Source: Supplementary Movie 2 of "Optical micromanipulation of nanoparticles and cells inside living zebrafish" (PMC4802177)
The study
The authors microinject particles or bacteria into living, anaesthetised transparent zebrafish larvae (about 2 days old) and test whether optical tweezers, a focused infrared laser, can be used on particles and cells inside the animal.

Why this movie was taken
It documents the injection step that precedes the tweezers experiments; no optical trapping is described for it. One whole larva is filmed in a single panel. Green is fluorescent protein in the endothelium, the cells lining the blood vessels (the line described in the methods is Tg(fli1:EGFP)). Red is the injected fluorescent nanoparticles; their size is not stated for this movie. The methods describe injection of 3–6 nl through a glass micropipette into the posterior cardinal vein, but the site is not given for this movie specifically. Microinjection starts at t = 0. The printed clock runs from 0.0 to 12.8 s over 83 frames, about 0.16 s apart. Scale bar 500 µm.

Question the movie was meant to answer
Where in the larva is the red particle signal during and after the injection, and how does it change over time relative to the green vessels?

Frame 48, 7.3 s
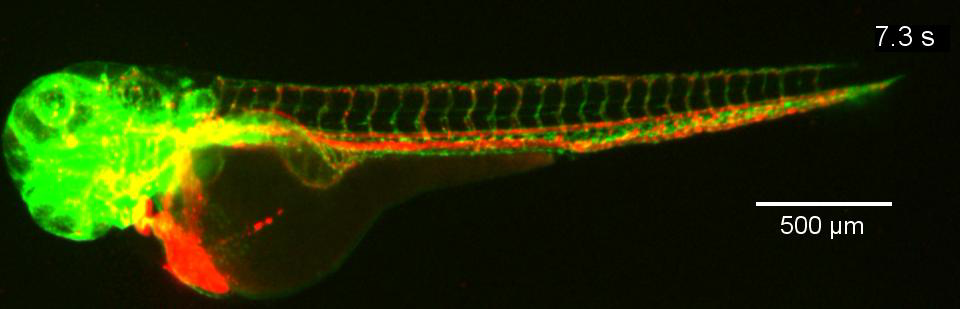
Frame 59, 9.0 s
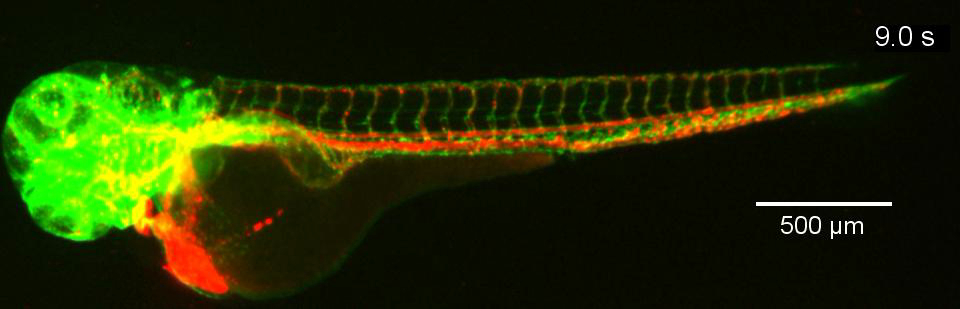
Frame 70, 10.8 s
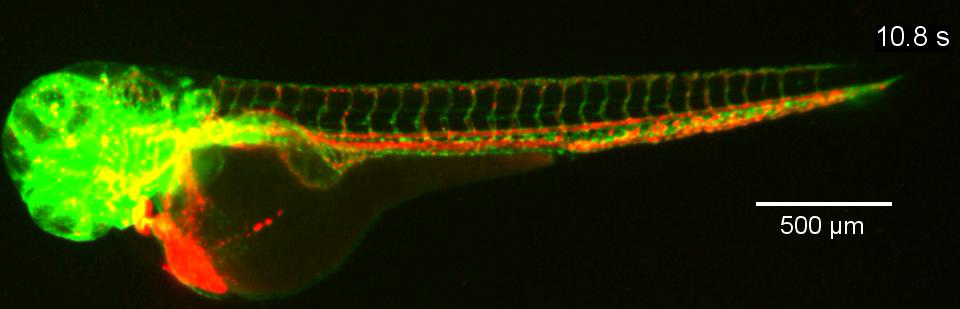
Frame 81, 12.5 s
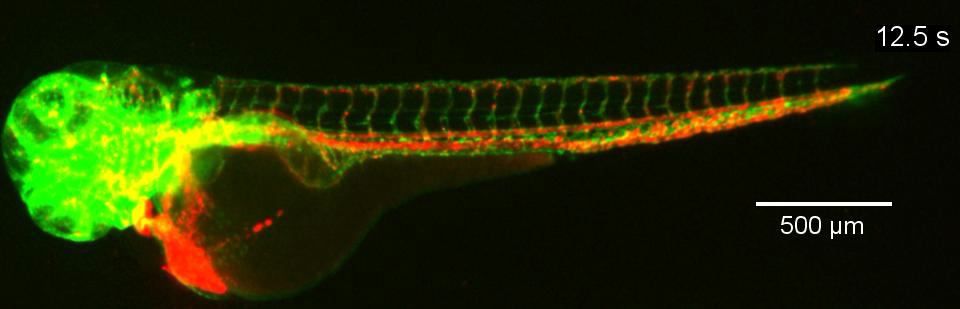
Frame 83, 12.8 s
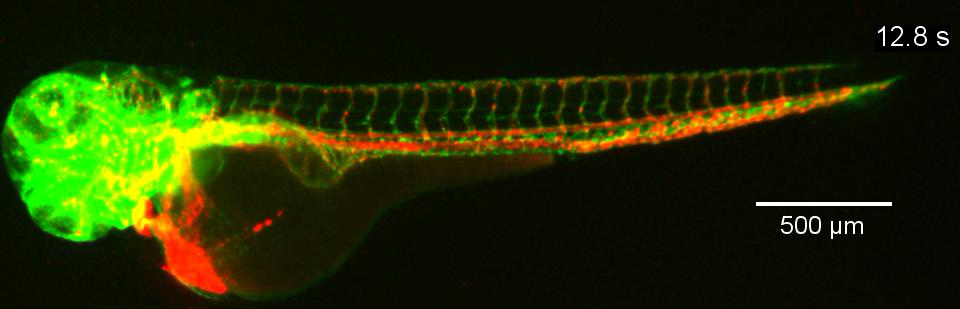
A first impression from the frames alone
Smooth return streams in the common cardinal vein turn into a field of persistent speckles, some apparently fixed. Frames: between 1.4 and about 3 s the vein carries smooth continuous streams. From about 4-6 s these become granular. A compact spot at the tailward edge of the channel recurs at nearly the same place from about 6.9 to 10 s, and by 12-12.8 s the speckles form a dense mottled patch. The notes describe streams thinning here but not this change. Inference: particles may be held on common cardinal endothelium or on macrophages over the yolk, making this a second retention site. Clumps passing or eddying in slow blood are the alternative. Established: the common cardinal vein is among the zebrafish veins reported to have scavenger endothelium.

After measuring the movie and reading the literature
A few injected particle clumps lodge in a vein
In one zebrafish larva filmed for 13 seconds, two bright spots of injected particles stayed nearly in place in the wide vein over the yolk, while most of the graininess there was still moving with the blood.

When particles enter the blood of a two-day zebrafish larva they circulate and return to the heart through the common cardinal vein, a broad channel over the yolk. The first reader saw its smooth return streams break into speckles and proposed that the vein was holding particles. The decisive tests, a marker for macrophages or endothelial membrane, higher magnification and a second fish, do not exist here, so the holder is untested.

The texture does change, but the index is modest (0.050 to 0.070), was as high during the first streams, and also rises in the trunk vein. What matters is what stays still. Most speckle does not: its median run is one frame, fluctuations are largely lost within 0.16 s, and fixed peaks are no more numerous than in displaced frames. 'A field of persistent speckles' is too strong.

Two spots, in one fish, do persist. One at the tailward edge appears at about 7 s and is present in 38 of 38 remaining frames. In the minimum projection the two score 71 and 51 against a chance limit of 26-28, and they survive three drift corrections, which reveal no robust third spot over the whole interval. A weaker one emerges near the end and passes only some tests. Blood at the paper's venous speed would cross about eight pixels per frame, so the finding's refuting test fails for these two spots and holds for most others.

Attachment is less certain. The edge spot moved 3.36 +/- 0.36 px while a stuck yolk deposit moved 1.90 +/- 0.05; it may creep, ride on different tissue or sit in an eddy. The second spot moved with the yolk, but brightened gradually from frame 26 and may partly be vessel shape.

The best reading is ordinary: a few clumps lodge at the wall while a clumpy suspension flows past. A retention site of consequence is not supported: the vein's mean red stays flat, while the caudal plexus climbs from 121 to 164.

The source paper says of this experiment that a growing portion of particles adheres to endothelium or enters macrophages; its figure of this movie stops at 3.0 s, and its main particle figures viewed show other, close-up fields. Other movies opened do not show particles in this vein. Polystyrene adhesion within minutes is in a review; caudal scavenging is known at 15 min to 1 h. What is left is place and time, for two spots.

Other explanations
Rivals 1-2 are subtypes of the best explanation. (1) Macrophage on the vein wall holding particles (about 15%): A is cell-sized within blur, and B brightens gradually; no reporter in this line. (2) Scavenger-endothelial capture (about 10%): only 2-3 discrete spots, no diffuse wall label, no rise in mean. Rivals outside it: (3) clump held in an eddy or slow edge without attachment (about 20%): A is at the channel edge and its 1.5 px excess motion favours this or slow rolling; presence in 38 of 38 frames speaks against. (4) Injury-related sticking or leak near the injection (about 10%): needle track crosses the yolk to the nearby pool, but A is ~45 px (~170 um) off the track and appears ~5.5 s after withdrawal. (5) Vessel-geometry brightness (for B mainly, about 5% overall): B is already marginal in frames 24-45; A's onset is too abrupt for this. (6) Codec, focus or whole-image drift artefact: rejected for A and B. (7) The finding's own refuter, every speckle moving at blood speed: fails for 2 spots, but describes most of the others.

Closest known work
Nearest: PMC4802177 (opened; source), same movie and the general statement of endothelial adhesion and macrophage uptake; lacks the CCV location and ~7 s timing. PMC8308170 (opened, passages; review): 1000 nm polystyrene adhered to endothelium some minutes after injection, high endothelial affinity of polystyrene, citing Evensen 2016 for PEG effects (not opened); no CCV, minutes not seconds. PMC9665412 (opened, passages): injection in the Duct of Cuvier, Stabilin-2 scavenger endothelium in the caudal vein at 1 h; returned passages do not describe capture in the CCV. PMC12444974 (opened, passages): CCV injection, DNA nanosheets accumulate in the caudal haematopoietic tissue from 0.25 h. The premise that CCV endothelium is scavenger-type was not verified in any paper I opened. Left as new: only place and time of two spots in one fish.

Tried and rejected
My first claim that A drifts with the yolk like something attached: linear fits show excess motion of ~1.5 px, so it is withdrawn for A and kept for B. Possible loss of fixed spots through uncorrected drift: repeating the projection with drift 1.56 and 2.75 px added no robust spot. Static fraction of high-pass variance rises 0.41 to 0.57 between frames 34-44 and 75-83, but was 0.61 at frames 12-22 and is 0.78-0.88 in trunk and tail vessels, so it mainly reports vessel shape. Region boxes for posterior cardinal vein, tail and intersegmental vessels in checks were misplaced and are replaced by masked regions in a check. Count of fixed peaks versus null: no excess. Ten searches found no paper on seconds-scale lodging in the CCV; they cover only openly licensed titles and abstracts.

